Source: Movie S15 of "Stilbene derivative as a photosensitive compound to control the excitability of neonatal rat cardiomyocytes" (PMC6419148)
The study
The authors grow confluent layers of ventricular heart muscle cells from 1–2-day-old Wistar rats and test how c-TAB, a light-sensitive stilbene compound with trans and cis forms, acts on electrical excitation.

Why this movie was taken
It belongs to a set (S12–S18) in which the layer is filmed with different doses of trans-c-TAB (5–30 µM), at about 20 and 37°C. The file has no caption or label, so its exact dose and temperature are unknown; it could also be an untreated control. The cells are loaded with Fluo-4, a dye that brightens when calcium inside the cells rises, used here to follow excitation. One grey-scale panel, seen through a low-magnification macro-view microscope under blue light. The methods give 50 frames per second; the file has 1000 frames. No clock or scale bar. Some experiments used electrical pacing; whether this one did is not stated.

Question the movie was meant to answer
Does the calcium signal in the layer change over time under this condition, and if so, where, how fast and how regularly?

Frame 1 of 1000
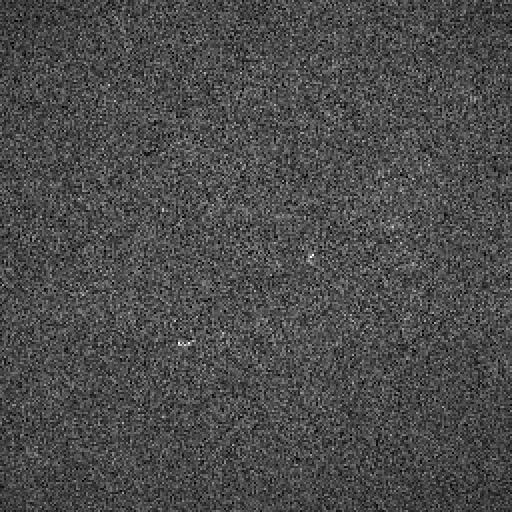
The layer is a sheet of neonatal rat ventricular myocytes, which gap junctions, mainly connexin 43 in such cultures, normally couple into one excitable tissue. When one cell fires, sodium channels depolarise its membrane and L-type calcium channels open; the entering calcium triggers more release from the sarcoplasmic reticulum through ryanodine receptors. Current passing through the junctions brings the neighbours to threshold, so excitation travels as a wave. Calcium then falls as SERCA pumps it back into the store and the sodium–calcium exchanger expels it. Fluo-4 reports this calcium rise, which follows the action potential with a short delay, so it tracks excitation without measuring voltage.

The experiment asks whether this chain still runs, and how regularly, under an unstated condition. A related photoswitchable cation, trans-azoTAB, suppresses sodium and calcium currents in neonatal rat cardiomyocytes (PMC4807758); trans-c-TAB might do the same, but this frame cannot show it.

Most cells show low Fluo-4 signal, as expected at diastolic calcium. Only just above the noise, a faint upright band of myocytes to the right of the bright spot near the field centre, and a looser group toward the lower left, have raised calcium. The layer is therefore probably excitable, though one frame cannot show whether these groups are travelling waves. The few tiny bright spots are perhaps calcium-overloaded or dead cells, or debris, not a spreading excitation.

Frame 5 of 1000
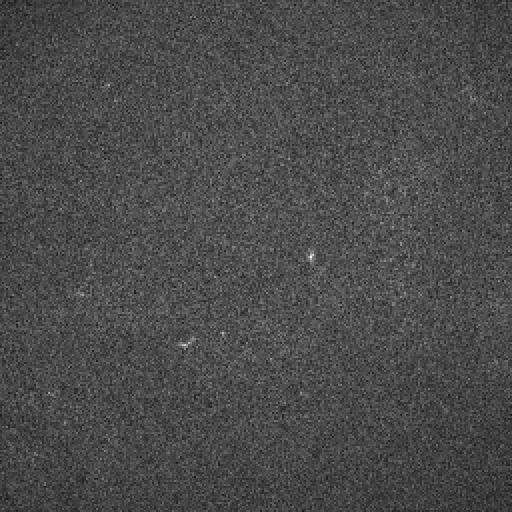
The myocytes are not all at rest: a faint, ragged band of cells to the right of the bright spot has raised calcium, and a second loose group is active toward the lower left. The rest of the sheet stays at low, apparently diastolic calcium. The drop in graininess since the first frame is an imaging or encoding effect and should not be read as calcium falling.

The interval probably covers less than a tenth of a second, and in that time neither group shifts measurably. A calcium transient in such cultures usually outlasts this interval, so the same cells are expected to stay bright. The two groups are probably parts of excitation already under way when filming began, but travel cannot yet be judged.

The small bright spots keep their places and do not recruit their neighbours, which weakens any reading of them as pacemaker sites and supports the earlier suggestion of damaged, calcium-loaded cells or debris.

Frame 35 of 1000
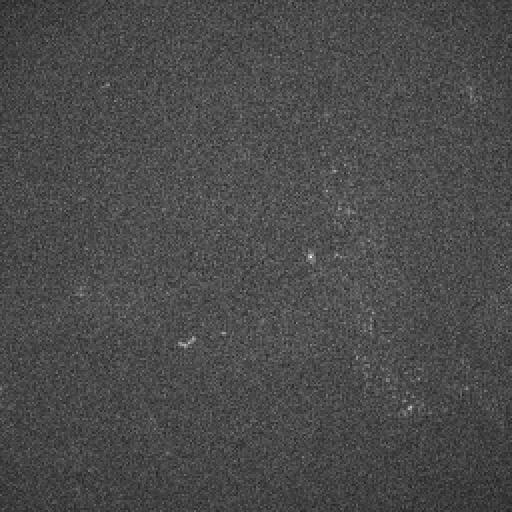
The layer is conducting: the faint, patchy band of firing myocytes shifts toward the persistent bright spot near the field centre. Cells nearer that spot light up in turn while those first active fade. The band's lower end joins a second group that comes in from the right margin, so the active line lengthens and bends. Toward the lower left, the other group moves out to the left margin and dims, perhaps the tail of an earlier wave.

This order of recruitment and recovery fits a propagating calcium wave carried by action potentials through gap junctions, with SERCA and the exchanger clearing calcium behind it. The band crosses only about a tenth of the field in roughly 0.3–0.6 s, so the front looks slow and its wavelength short. Reduced sodium or calcium current, weak coupling or cool temperature could each do this, as could the compound. The patchiness may reflect uneven firing or dye signal near the noise.

The bright spot is not the source, since the wave approaches it.

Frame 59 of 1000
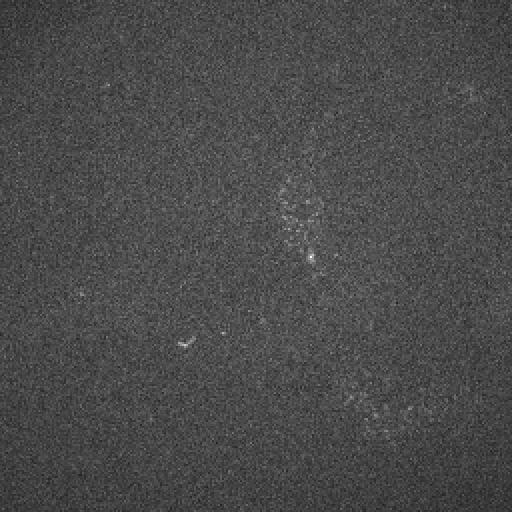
The myocytes are still conducting, but the active band now shows as two separate patches. Near the field centre, excitation reaches the persistent bright spot and recruits cells just beyond it, while cells on the side it came from return towards resting calcium. The second patch advances outward as a curved front, recruiting cells farther from the centre. Each shifts by only about 5–10% of the field in roughly 0.25–0.5 s, which supports the slow front inferred earlier.

Between them, the linking cells fade and no clear new front replaces them. Current may have failed to bring their neighbours to threshold, through weak coupling, reduced sodium or calcium current, or incomplete recovery; alternatively, their transients are simply too small for Fluo-4 to show above the noise. A true break would leave free wave ends that can curl into re-entry, but no rotation is established yet.

The bright spot barely changes as its neighbours fire, so it is probably not a normally cycling myocyte.

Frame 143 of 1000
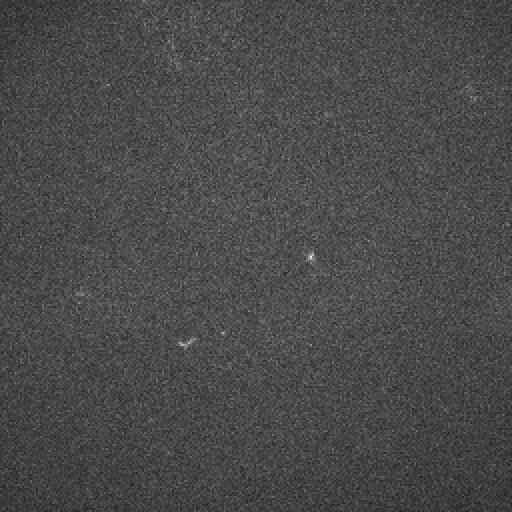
The myocytes are firing in several small, separate groups rather than in one sheet-wide beat. Near the field centre, excitation leaves the bright spot and recruits cells up and to its left, about an eighth of the field in 0.3–0.6 s. It then stops spreading leftward: its remaining activity turns up as a thin strip above the centre and fades. No firing is detected in the cells farther left, so this wave is probably blocked there, unless their transients are too small for Fluo-4 to show. The lower front dims as it nears the bottom margin.

Meanwhile a second excitation enters near the upper right margin, spreads a short way down and inward, and fades toward the right margin. About half a second to a second after it is well formed, a patch appears at the upper margin and advances inward.

Probably each weak front supplies too little current to the resting or refractory cells ahead, as reduced sodium current or poor coupling would allow. The late patches may be new waves or an older one returning through tissue outside the view; re-entry is plausible, but no closed circuit is visible. The layer remains excitable, not silenced.

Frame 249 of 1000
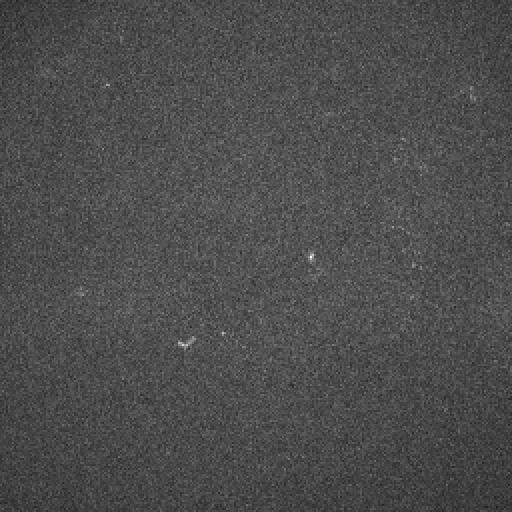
Two weak waves now run through separate parts of the myocyte sheet. Cells activated at the upper margin pass excitation sideways toward the upper left corner, where the patch fades almost into the noise. A second wave enters from the right margin and moves inward as an upper and a lower group. By the end, scattered cells between them have raised their calcium, forming a faint curved front. Cells nearer the margin have dimmed again, as expected if SERCA and the exchanger are restoring diastolic calcium.

Both waves cover roughly a fifth to a quarter of the field in about 0.7–2 s. Their similar pace suggests that slow conduction is a property of much of the layer, not of one damaged spot; low sodium current, weak coupling or cooling would fit.

The late activation of the linking cells suggests current from both sides brought them to threshold, so the gap was probably delay rather than permanent block, unless noise hid earlier firing. The right-hand wave could be a new beat or a returning one; no closed circuit is visible.

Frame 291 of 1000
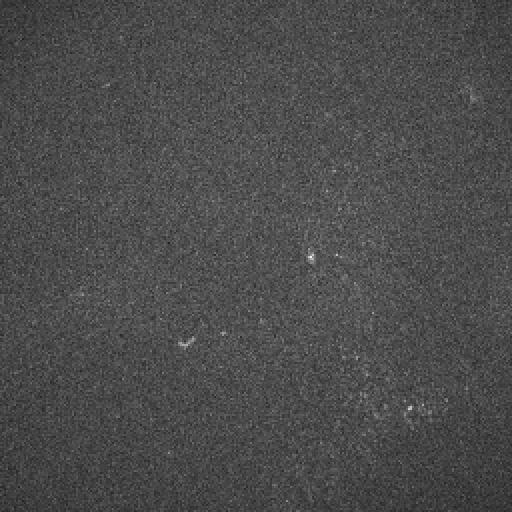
The right-hand wave has become one long, ragged front of firing myocytes, and it is still conducting. Its middle moves inward, recruiting cells close to the persistent bright spot, while cells behind it return to low Fluo-4 signal, consistent with calcium clearance. The once-separate upper and lower groups advance together, which supports delay rather than lasting block between them.

The lower end grows from three sides. Excitation runs down from the front, a band of firing cells comes in from the right margin, and a separate group appears near the bottom margin, ahead of the front and divided from it by quiet cells. The bottom group spreads inward and joins the others by the end, beside a bright cluster at the lower right. The bottom group therefore did not arise by simple extension of the visible front; part of the wave probably took a route outside the view, although a local focus there cannot be excluded.

The middle advances only about a tenth of the field in roughly 0.4–0.8 s. The joined line bends at its lower end, but no cells are seen re-excited around a closed path, so re-entry remains unproven. The cluster's brightness could reflect larger transients or simply more dye.

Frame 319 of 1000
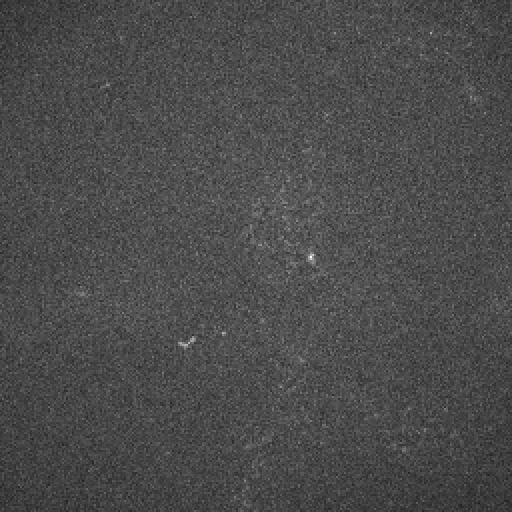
The long front of firing myocytes is still conducting inward, but it is separating again. Beyond the persistent bright spot, cells up and to its left raise their calcium strongly, then dim as neighbours farther on take over. Below, the group that entered from the bottom margin and the lower-right cluster form one bent line. Its inner side moves on inward as a thin, ragged line along the bottom and up toward the centre, while the cluster itself fades as calcium is cleared. The upper segment advances only about an eighth of the field in roughly 0.3–0.6 s, the same slow pace as before.

Between them, just below the bright spot, no clear front remains. This qualifies my last note: the joined front was not secure. Current there may be failing to bring cells to threshold, or their transients may be too small to detect.

Behind the front, a faint group near the upper right margin also activates, probably starting another wave while this one is still crossing. Cells there last fired about 2.4–4.7 s earlier, also while a wave was near the centre. Repeated pacing, an outside focus or re-entry could each supply it; no closed circuit is visible.

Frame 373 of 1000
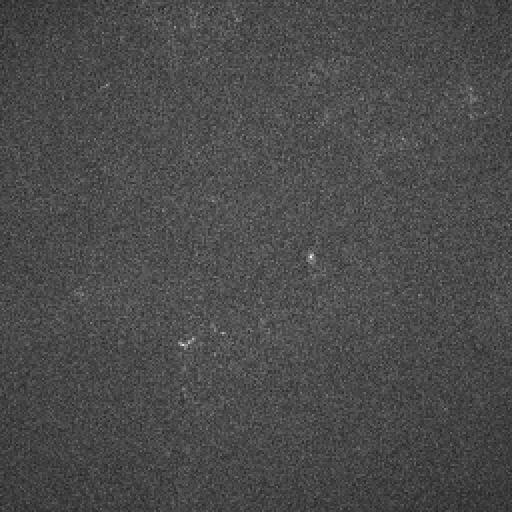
The front of firing myocytes survives mainly through its lower part. Cells just below the persistent bright spot, where I suspected failure, fire late, so that gap was again delay, not lasting block. From there excitation moves on to scattered cells around the V-shaped bright mark, crossing about a fifth of the field in roughly 0.5–1.1 s, then thins almost into the noise. The segment left of the bright spot does not keep pace: its leading edge stalls and then fades. Probably its current no longer brought the cells ahead to threshold, through weak coupling, low sodium current or incomplete recovery, although undetectably small transients could look the same.

The upper-right group is now better supported as a new wave, because activity shifts inward from it at a similar slow pace, in loose patches. Late in the interval, cells at the upper margin also fire, near where a wave entered earlier. Such repeated activation suggests pacing, an outside focus or a returning wave; no closed circuit is visible.

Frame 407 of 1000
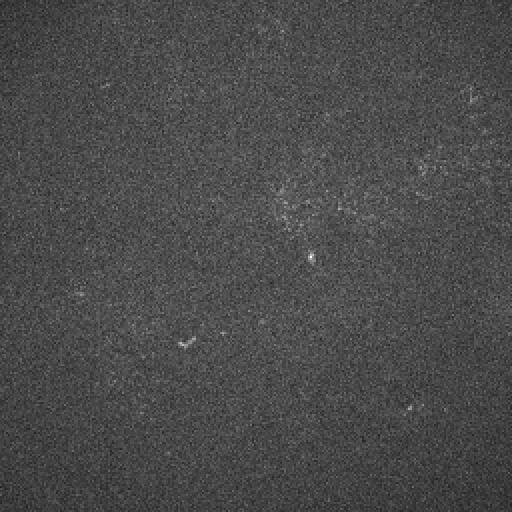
The second wave has grown from loose patches into a ragged front of firing myocytes that runs inward from the right margin. The front moves down and toward the centre by about a tenth of the field in 0.3–0.7 s, as slowly as before. Its inner end, where most cells now light up, curves just above and to the left of the persistent bright spot. Cells there also fired around frame 319, so they recovered enough to be excited again within about 0.9–1.8 s.

The older wave did not die near the V-shaped mark: faint firing spreads to cells beyond it, toward the lower left. At the upper margin, one patch moves inward and fades while another appears nearer the middle.

Late on, a small lower-right cluster fires well ahead of the visible front, roughly where one lit up around frame 291. An unseen route from the margin, a local focus or pacing could explain this. Repeated activation fits a rhythmic source or re-entry, but no closed circuit is visible.

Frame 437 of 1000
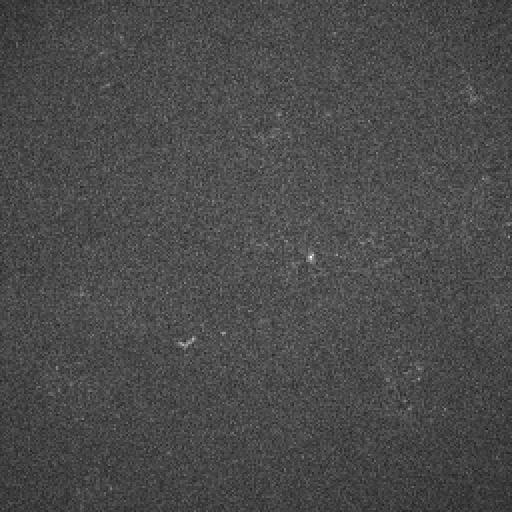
The second front of firing myocytes keeps moving on its outer side but falters near the centre. Its strongest part reaches the persistent bright spot and then dims, leaving a thin, broken line of active cells beside the spot and only a faint few just below it; its outer end slides down along the right margin. The advance is again only about a tenth of the field in 0.3–0.6 s. Cells just below the spot fired in the previous wave only about 1.1–2.2 s earlier, so incomplete recovery could explain the faltering. Brightness alone is a poor guide to the strength of a wave: the same patch up and left of the spot was brightest in the earlier waves too, probably through local dye loading or calcium release.

The lower-right cluster proves to be a separate activation. From a small spot well inside the sheet it enlarges, then excitation spreads up and inward into a loose arc while the first cells fade. With quiet cells all around it at the start, a local focus is more likely than extension of the front or entry from a margin.

The oldest wave continues faintly toward the lower left. The front's inner end also turns upward as a thin tongue that becomes a weak group above the centre. A turning end can lead to re-entry, but no closed circuit is visible.

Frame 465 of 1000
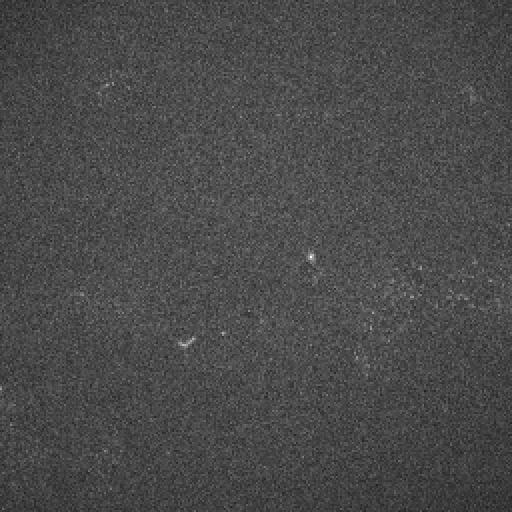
The second front of firing myocytes continues on the right although it has failed near the centre. To the right of the persistent bright spot, excitation moves downward and fills in toward the right margin until a broad, patchy band of cells is active, while its inner end beside the spot shrinks to a few faint cells and stops. The right-hand cells last fired about 2–5 s earlier, but those just below the spot only about half as long before, so the current probably found recovered tissue on one side and still refractory tissue on the other. Better coupling on the right would look similar.

The separate lower-right activation keeps moving up and inward as its first cells fade. By the end its cells and the descending band form an almost continuous, bent line. If they meet, each should find refractory cells ahead and stop, but no such extinction is visible yet.

Elsewhere, the oldest wave reaches the lower left margin, and the group above the centre fades. A small cluster fires toward the upper left corner; faint activity links it to the patch that began at the upper margin, so it is probably that wave's outer end, on the route taken by an earlier wave. No closed circuit is visible.

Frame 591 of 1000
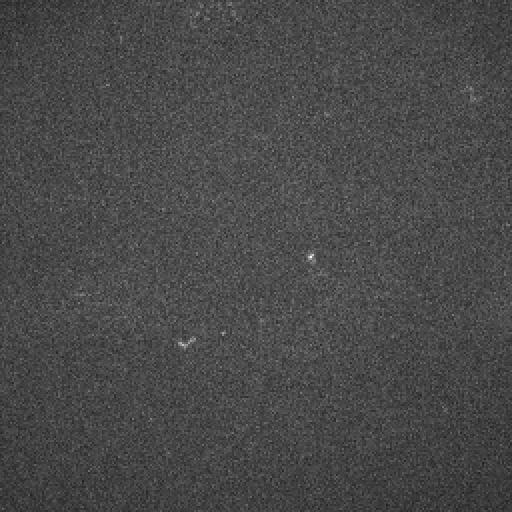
The two fronts of firing myocytes stop soon after forming their bent line. Most of the band and arc goes quiet within about 0.3–0.6 s, as expected if each met refractory cells left by the other. Simple conduction failure, or transients too small to detect, could look the same.

The extinction is incomplete: firing persists at the inner end of the bent line and moves downward into a compact lower-right cluster, which brightens and fades. This cluster lies farther inward than the site active around frames 291 and 407, and its cells follow on directly from the line above, so excitation probably escaped downward into recovered tissue rather than starting again at a focus. A small group also fires at the lower right margin, as the outer end of the band continues down that edge.

Elsewhere, the upper-left group spreads briefly and dies out, and a few cells at the left margin fire. Cells near the upper right corner then fire and pass weak activity a short way inward, and finally a new patch appears at the upper margin. Both sites repeat after about the same interval as before, roughly 2.3–4.6 s, so an edge rhythm continues while the centre of the sheet stays at diastolic calcium. The layer remains excitable. No closed circuit is visible.

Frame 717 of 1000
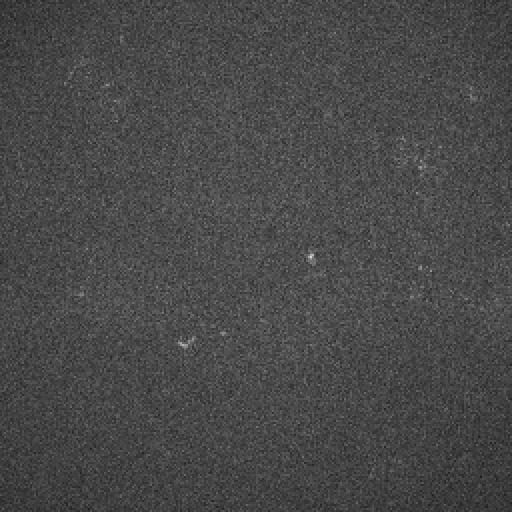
Myocytes keep firing along the edges while the centre of the sheet stays quiet. The upper-margin patch spreads inward and divides: one part fades nearer the middle of that margin, and the other passes faintly along to the upper left, where a cluster fires and spreads as its first cells fade. This repeats the route taken by the two earlier upper-margin waves, so continuation is more likely than a separate focus.

Before that activity ends, a new wave enters from the right margin. Its cells recruit neighbours about a tenth of the field inward in roughly 0.4–0.8 s, while those behind dim. A second, looser group fires below, so this wave again arrives in upper and lower parts, as around frame 249. That repeat suggests lasting differences in coupling or excitability along the route. By the end a small group is also firing near the bottom margin, ahead of this front.

The right-margin cells fire about as long after their previous activation as that one followed the one before, roughly 2.4–4.9 s, and the upper-margin patch also keeps this interval. The edges are therefore fairly regular, while conduction into the centre is not. Pacing, a steady focus or re-entry outside the view could supply this rhythm; no closed circuit is visible.

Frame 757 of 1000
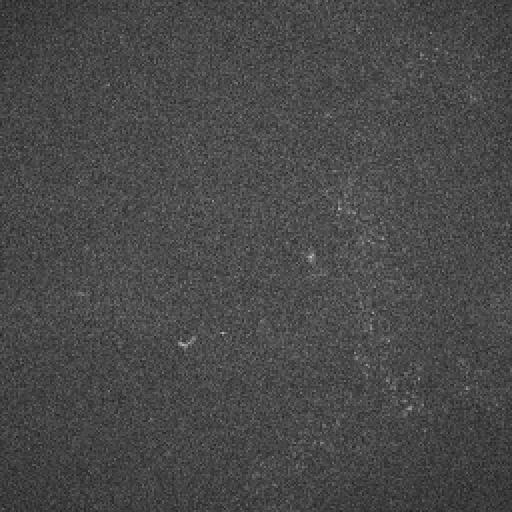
The right-hand wave becomes a long, continuous-looking front of firing myocytes. Cells between its upper and lower groups fire within about 0.1–0.4 s, and by the end a ragged line runs from above the persistent bright spot down to the lower right, with a branch reaching the right margin. Its upper end and its middle each advance about an eighth of the field in 0.4–0.8 s, while cells behind return toward diastolic calcium. As around frame 291, upper and lower groups fuse and activity extends downward, supporting a repeatable route set by local coupling or excitability.

The group near the bottom margin, still ahead of the front, spreads inward as its first cells fade and nearly joins the lower-right cells by the end. A bottom group arrived the same way before frame 291, which favours a recurring route outside the view or a local focus. Faint cells near the upper right corner also activate behind the front, possibly another wave, as around frame 319. The upper-left cluster goes quiet. No closed circuit is visible.

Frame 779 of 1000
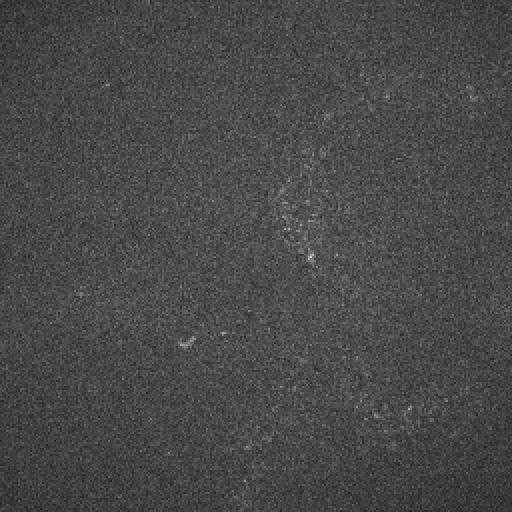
The long front of firing myocytes splits again, much as it did around frame 319. Its upper part passes the persistent bright spot: cells up and to the left of the spot raise their calcium as those nearer the right margin dim, an advance of about a tenth of the field in 0.2–0.4 s. Below the spot, the linking cells fade into a faint trail. The lower-right cluster widens and joins the group that came in from the bottom margin, forming one bent line whose far end moves inward along that margin.

That the same patch fires strongly and the same stretch weakens supports fixed local differences, probably in coupling, sodium current, calcium release or dye loading. The earlier gap proved to be delay, so lasting block should not be assumed here.

The upper-right activity now extends down and inward and meets the front's upper end, so together they form a single arc. It is probably a new activation rather than a lagging flank, because the same site also fired around frame 545, when no front was crossing the centre. Two fronts meeting this way bring a free end into contact with another wave, but no closed circuit is visible.

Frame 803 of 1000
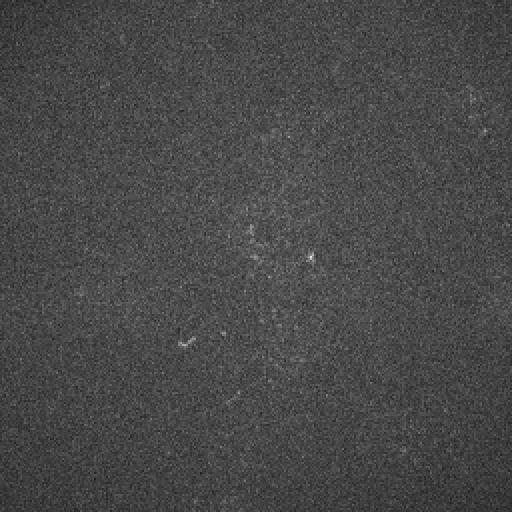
The myocytes just below the persistent bright spot fire late again, so the weak stretch in the front is once more delay rather than block. Scattered cells lower down raise their calcium first, then fainter cells above them follow, nearly closing the gap to the upper segment. The order suggests that current from the lower part, more than from the front beside the spot, brought them to threshold; the same stretch also fired late before frame 373.

The upper segment turns inward and down, moving less than a tenth of the field in roughly 0.25–0.5 s. It stays active just left of the spot, while the cells that fired most strongly above it begin to return toward diastolic calcium. This is near where the earlier front stalled, so the tissue ahead may be less excitable or poorly coupled, although small transients could be hidden.

The lower-right cluster fades almost completely. The upper-right arc thins and breaks, leaving its outer part to move toward the right margin, so a separate wave there remains possible. No closed circuit is visible.

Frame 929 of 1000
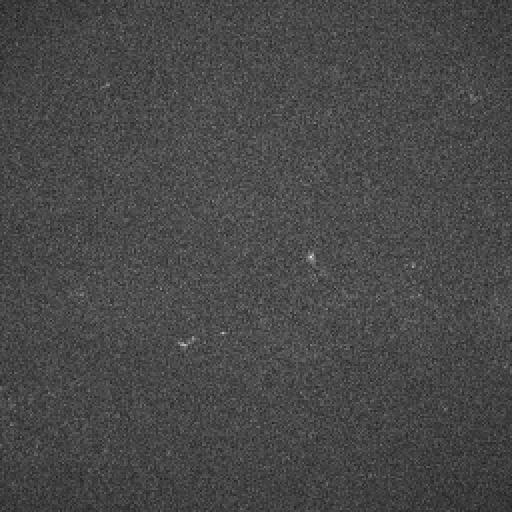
The myocytes carry the older front out of the centre. Its upper and lower parts merge left of the persistent bright spot, so the stall I suspected was probably delay. Activity then weakens near the V-shaped mark, strengthens beyond it and reaches the lower left margin, crossing nearly half the field in 1.3–2.5 s. It takes the same exit as the oldest wave around frames 407–465, so excitation probably follows lasting local differences in coupling or excitability.

The right-margin cells now prove to be a separate new wave: they recruit neighbours downward and then inward by about a fifth of the field in 0.6–1.3 s. Unlike the earlier right-hand waves, only the lower part moves inward. Cells on the upper route fired only about 1.5–3 s before, so incomplete recovery may block them. The lower part dims for a time but stays active.

Upper-margin cells also fire and pass activity inward; this time it dies out above and left of the centre, not at the upper left. Firing at this margin peaks near frames 147, 385, 613 and 835, so it repeats every 222–238 frames (about 2.2–4.8 s). A steady focus, pacing or re-entry outside the view would fit; no closed circuit is visible.

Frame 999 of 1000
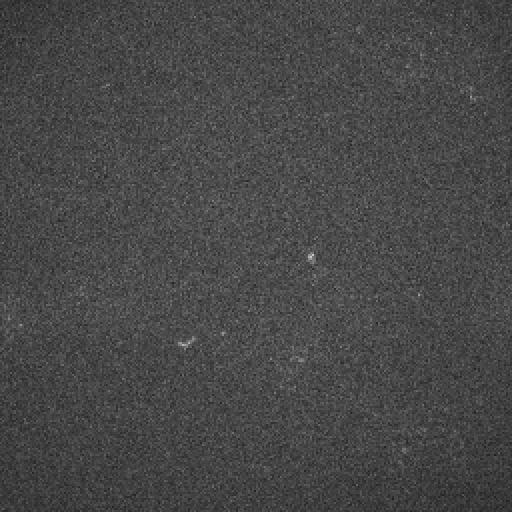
The right-hand wave keeps conducting through its lower part. Myocytes to the right of and below the persistent bright spot fire in a broken line, joined by cells from the right margin, and excitation moves down into the lower-right cluster in roughly 0.35–0.7 s. A separate group enters from the bottom margin ahead of it, spreads inward and meets the cluster as it peaks, as before frames 291 and 757. The cluster then begins to return toward diastolic calcium. The line's inner end continues as a small group well below the bright spot; the stretch just beneath the spot, which lagged before, has not visibly fired by the end, so this wave may be late there or blocked.

Late on, cells near the upper right margin activate, probably starting another wave, after about the same interval as their previous firings. The layer therefore ends the movie still excitable: activation at the edges is fairly regular, while conduction through the interior is slow, patchy and variable. Pacing, a focus or re-entry outside the view remain possible sources, and without a matched control the compound's role cannot be judged.

